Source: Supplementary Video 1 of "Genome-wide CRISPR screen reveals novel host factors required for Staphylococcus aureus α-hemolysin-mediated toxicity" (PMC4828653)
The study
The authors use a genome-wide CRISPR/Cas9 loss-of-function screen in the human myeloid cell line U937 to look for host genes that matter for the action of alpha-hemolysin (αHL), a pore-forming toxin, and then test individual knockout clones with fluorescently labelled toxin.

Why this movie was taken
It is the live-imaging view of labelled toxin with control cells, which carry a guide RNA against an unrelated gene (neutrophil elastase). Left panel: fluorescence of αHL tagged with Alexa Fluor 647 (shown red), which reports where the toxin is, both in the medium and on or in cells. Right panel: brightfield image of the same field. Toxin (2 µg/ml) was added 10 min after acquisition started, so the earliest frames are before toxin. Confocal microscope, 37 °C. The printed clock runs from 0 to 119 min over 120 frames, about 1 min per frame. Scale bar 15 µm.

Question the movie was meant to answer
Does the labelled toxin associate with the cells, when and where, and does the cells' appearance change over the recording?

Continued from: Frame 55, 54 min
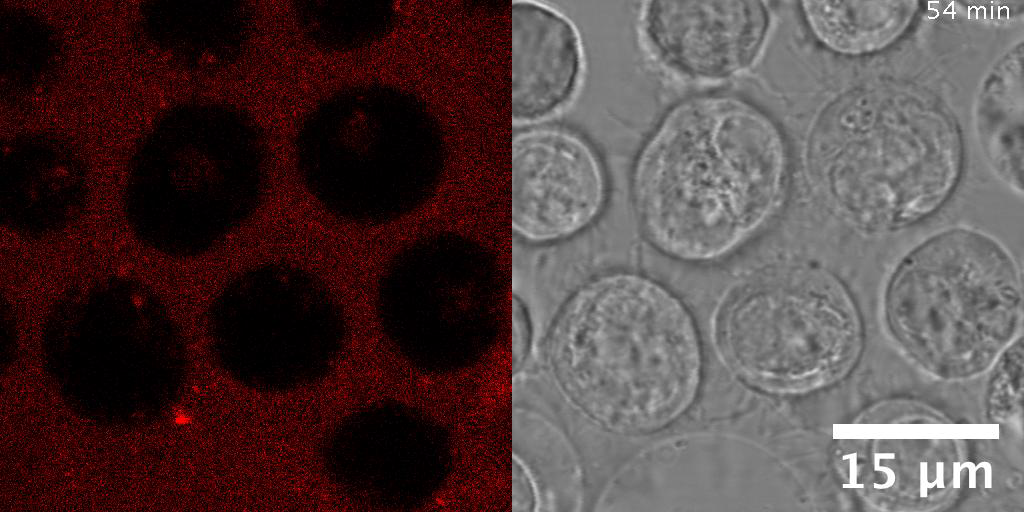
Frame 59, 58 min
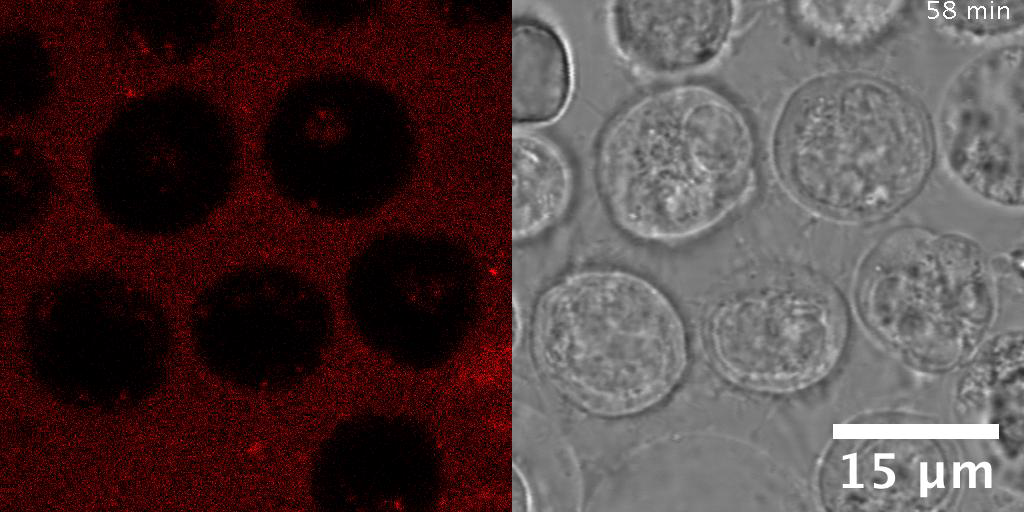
The cells keep αHL in a central internal compartment, and in two of them it becomes clearer while the surrounding cytoplasm still excludes toxin. The upper right cell's small ring persists from 54 to 58 min and is most distinct from 56 min. However, the vacuole-like bodies beside it lose definition by 58 min, so their proposed link to toxin remains weak. The right-hand cell's faint patch resolves into several puncta, as clustered endocytic vesicles might.

The central cell shows a smooth, round body about 6 µm wide, clearest at 56 to 58 min. αHL is absent from it, and the faint toxin group lies in the adjacent granular cytoplasm. If that body is the nucleus, the toxin is juxtanuclear; a toxin-free vacuole is the alternative.

The right-hand cell becomes notched and lobed at 57 to 58 min. Its lobes exclude αHL, so motility or early blebbing fits better than rupture. The two granular edge cells differ: the upper right one has equilibrated with the medium, whereas the lower right one now holds αHL at about twice the medium level, so retained toxin is still building up in it or more of it has come into the section.

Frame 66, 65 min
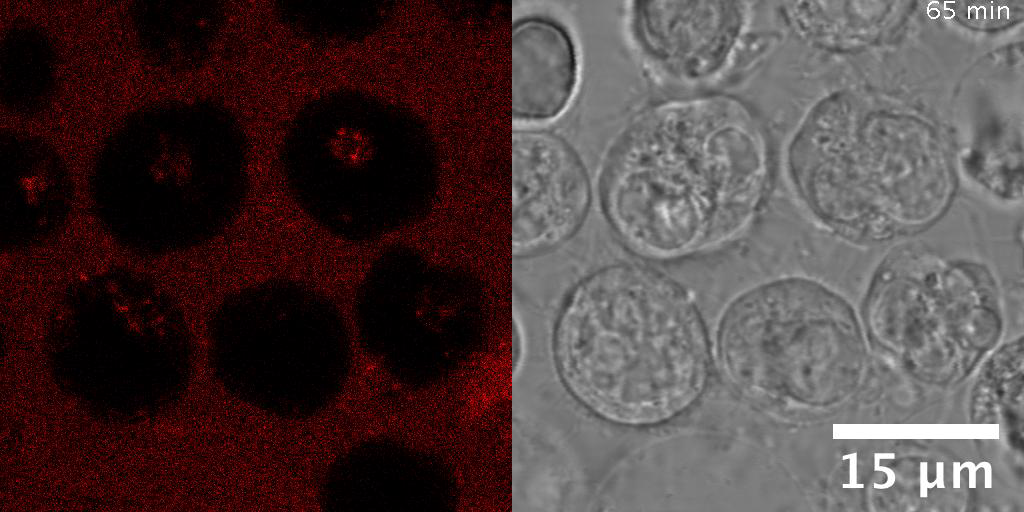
The cells now hold αHL mainly in clusters of separate puncta beside what is probably the nucleus, where endosomes often gather around the microtubule-organising centre. In the upper right cell, the small ring brightens from about 62 min and resolves into a rosette of spots by 65 min, next to the indented edge of a large smooth outline, perhaps a kidney-shaped nucleus. The central cell's group also lies in granular cytoplasm between two smooth bodies, making a lobed nucleus somewhat likelier than the toxin-free vacuole I considered at 58 min.

The central and upper right cells have also grown: their toxin-free sections are about a fifth wider than at 19 min, whereas the lower left cell has barely changed. Water following ions through αHL pores could swell them, but settling or flattening against the glass would also widen a single section.

Signal rises in the left-edge cell, and the lower left cell gains a band of puncta from 62 min. Meanwhile, the lower middle cell's spots dwindle until it is nearly dark. Uptake and vesicle movement could contribute, but cells shifting through the optical section remain a strong alternative. The right-hand cell stays lobed and still excludes αHL, so its shape change persists without evident rupture.

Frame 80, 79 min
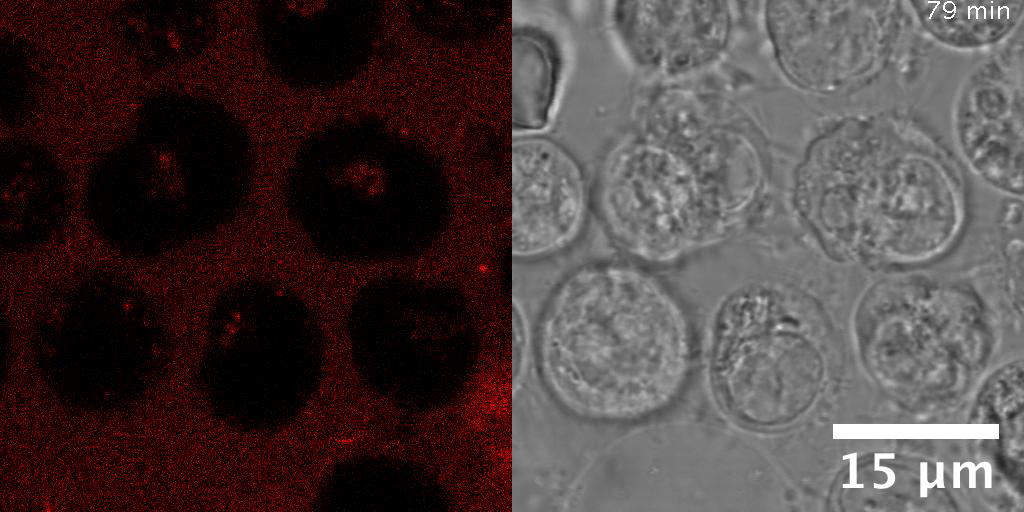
The cells keep αHL in granular cytoplasm beside the nucleus, now clearest in the lower middle cell. Its puncta return by 67 min and remain to 79 min in a granular cap against a smooth body, probably the nucleus, that comes into view alongside them. The near-darkness at 65 min therefore reflected the cell's position in the section more than toxin loss. Rosettes persist in the upper right and central cells, consistent with late endosomes or lysosomes. The lower left cell's band fades as its outline blurs, so refocusing is likelier than degradation.

The central cell raises a broad upper lobe from about 70 min, while the right-hand cell's notch largely fills in. Both still exclude αHL, so motility or non-lytic blebbing fits.

The granular upper right edge cell is now sharply focused yet still admits toxin almost to the medium level, so height cannot explain its lack of exclusion. The lower right granular cell concentrates αHL further, to more than twice the medium level. Permeabilisation remains limited to a few cells.

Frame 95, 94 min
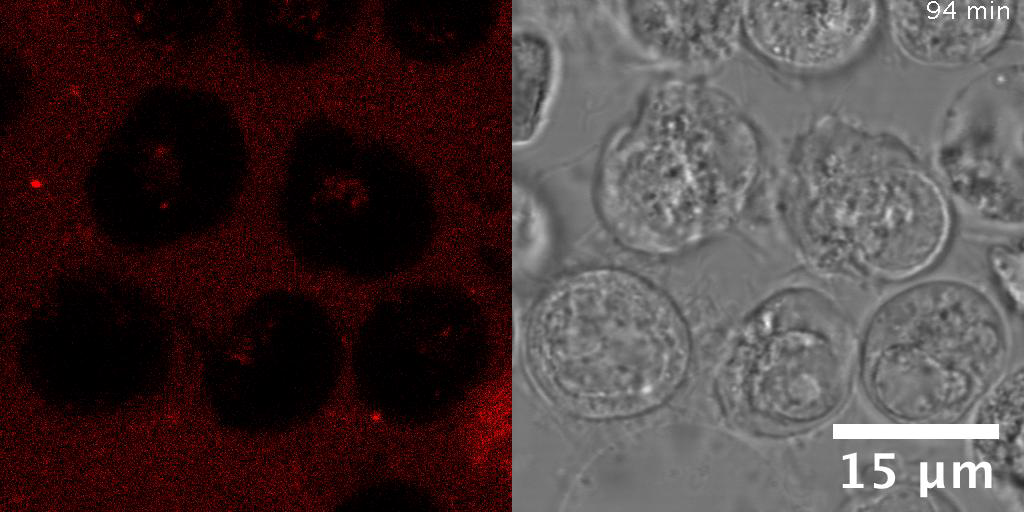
The cells still keep αHL in small internal clusters and exclude it from the rest of their cytoplasm more than 80 min after addition, so whatever pores have formed have not opened most of them to the toxin itself. Pores too narrow for protein could still leak ions unseen. The rosette in the upper right cell persists beside its nucleus, as does the lower middle cell's granular cap. The central cell's group is fainter and looser, with a separate spot at 89 and 94 min, perhaps a vesicle moving away or entering the section.

The right-hand cell loses its lobes and is smoothly round by 92 min, and by 94 min a sharply outlined, lobed body, probably its nucleus, stands out in it. The upper right cell raises a blunt, toxin-excluding protrusion from about 86 min. Such reversible reshaping favours motility or non-lytic blebbing. The lower left cell looks slightly broader by 94 min, but its outline sharpens too, so swelling is unproven.

The upper right edge cell keeps a pale, smooth-edged region with granules gathered to one side and still admits αHL, as a swollen, permeable cell would.

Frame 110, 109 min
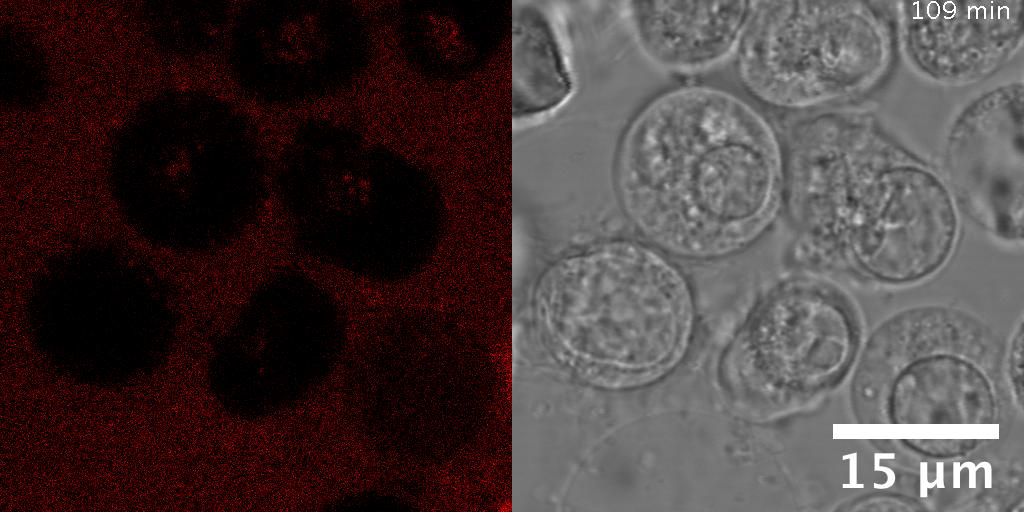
The right-hand cell now loses its barrier to protein, the first cell that looked healthy to be caught as it leaks. At 96 min it still excluded αHL and held internal puncta. By 99 min the puncta have faded, its nucleus has a sharp border and a very faint haze appears inside. αHL then rises to about a fifth of the medium level by 104 min and about half by 109 min, in cytoplasm and nucleus alike. Its cytoplasm turns paler and its outline slightly broader, suggesting swelling and dilution. A shift in height is less likely, because the nucleus stays sharp while neighbours remain dark.

The αHL channel is too narrow for folded toxin, so larger membrane lesions probably followed ionic stress. In THP-1 monocytes, αHL causes NLRP3-dependent necrosis that high extracellular K⁺ prevents [PMC2758589]; gasdermin D would be a plausible effector, but secondary necrosis would look similar, and this movie cannot prove the toxin responsible.

The lower middle cell carries a pale bleb from about 97 min that excludes αHL, so it is sealed. The central cell loses its lobe and rounds up by 104 min, yet excludes αHL. It and the upper right cell keep internal clusters, so visible uptake does not predict when a cell fails.

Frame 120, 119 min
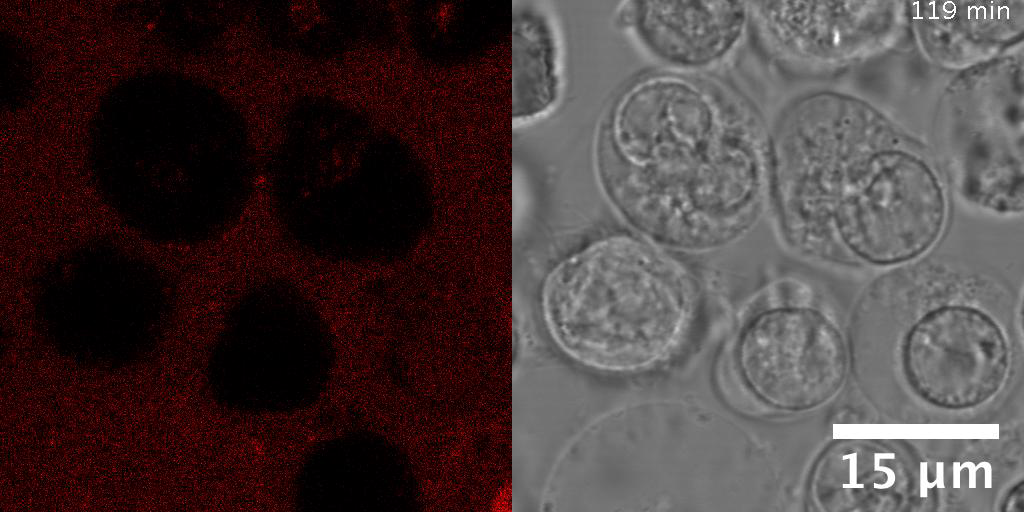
The right-hand cell has completed its failure as a barrier: αHL inside it climbs from half the medium level at 109 min to about 80% at 113 min and is nearly indistinguishable from the medium by 116 to 119 min. Its cytoplasm has largely cleared to a pale zone around a sharply bordered nucleus, as expected if soluble contents leak out and the cytosol is diluted. Even the nucleus barely excludes toxin, and a monomer of about 33 kDa is small enough to pass through nuclear pores.

The lower middle cell may be approaching the same state. Its granular cap and puncta are gone by 119 min, leaving a round, sharp nucleus-like body beside pale lobes. The right-hand cell looked similar just before leaking, but this cell still excludes αHL, and refocusing or rotation could explain the change.

In the central cell, two rounded bodies sharpen from 114 min, probably lobes of one nucleus, while its αHL group fades; the cell is now about 16 µm across against 13 µm at 19 min, so swelling without protein leak is plausible. The upper right cell's granular half looks hazier, at under a fifth of the medium level, but its nucleus stays dark, so dispersed vesicles fit better than a cytosolic leak. The recording ends with early surface binding and later internal clusters in many cells, but permeabilisation in only a few.

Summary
ΑHL normally docks on host-cell ADAM10, assembles into heptameric pores and disturbs ion balance; cells may internalise bound toxin. Here the U937 cells were already motile and ruffling before toxin. αHL appeared in the medium at 10 min, rose about fourfold by 34 min, and formed arcs and patches on many cell surfaces from 11 to 18 min, often on projections or tapered ends. From 19 min the broad patches gave way to dots, and puncta appeared within cell outlines. By 39 to 41 min several cells held compact internal clusters, and by 65 min rosettes lay in granular cytoplasm beside probable nuclei, consistent with endocytosis and transport inward. Clusters came and went partly because cells shifted through the optical section.

Most cells kept excluding αHL from the rest of their cytoplasm to the end. A granular edge cell, probably abnormal before toxin, excluded αHL at 10 min but filled slowly, to about 60% of the medium level by 24 min and 90% by 51 min. The right-hand cell, healthy-looking until late, filled from about 99 min to half the medium level at 109 min and fully by 117 to 119 min, while its cytoplasm cleared around a sharp nucleus. A second granular cell held αHL two to three times above the medium, and a pale outline was probably permeable too.

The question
The movie answers partly. Association is clear: αHL exceeds the medium level at cell margins within minutes, and lies within outlines from about 19 min, convincingly in clusters at 41 and 65 min. Uptake is the best reading, but without a membrane or endosome marker, deep surface folds remain possible.

Appearance does change: ruffles retract, lobes form and resolve, nuclei become prominent, the central and upper right cells widen, and two cells are seen losing their barrier, one early and one late. Whether αHL causes this is unresolved, because motility preceded toxin, one leaky cell probably looked abnormal beforehand, and no toxin-free recording is shown. The movie also cannot show whether bound toxin formed pores, or whether binding needs ADAM10.

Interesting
1. Cells admitted protein gradually: the right-hand cell over about 15 to 20 min after its nuclear border sharpened, the granular edge cell over about 40 min. αHL pores are too narrow for folded toxin, so secondary lesions are likely. I am fairly sure of both leaks, unsure of their cause. In THP-1 monocytes, αHL-induced necrosis needs NLRP3 and K⁺ loss [PMC2758589]. Adding a K⁺ reporter and propidium iodide, with gasdermin D knockout or high extracellular K⁺, would separate ion loss from lysis.

2. Cells with prominent αHL clusters, such as the upper right cell, kept protein out to 119 min. The central cell widened from about 13 to 16 µm without leaking, which may be swelling or flattening. Internalisation may remove pores and protect cells, as lysosomal degradation seems to in some airway cells [PMC7996177], or may simply not determine survival. Confidence is low with so few cells. Z-stacks, endosome markers and endocytosis inhibitors, scored against survival, would test it.

3. Early αHL favoured projections and tapered ends. ADAM10 may be concentrated there, or folded membrane may brighten the signal; I am moderately sure of the pattern. Co-imaging ADAM10 and a membrane dye, with ADAM10-knockout cells and a non-oligomerising toxin, would distinguish these.

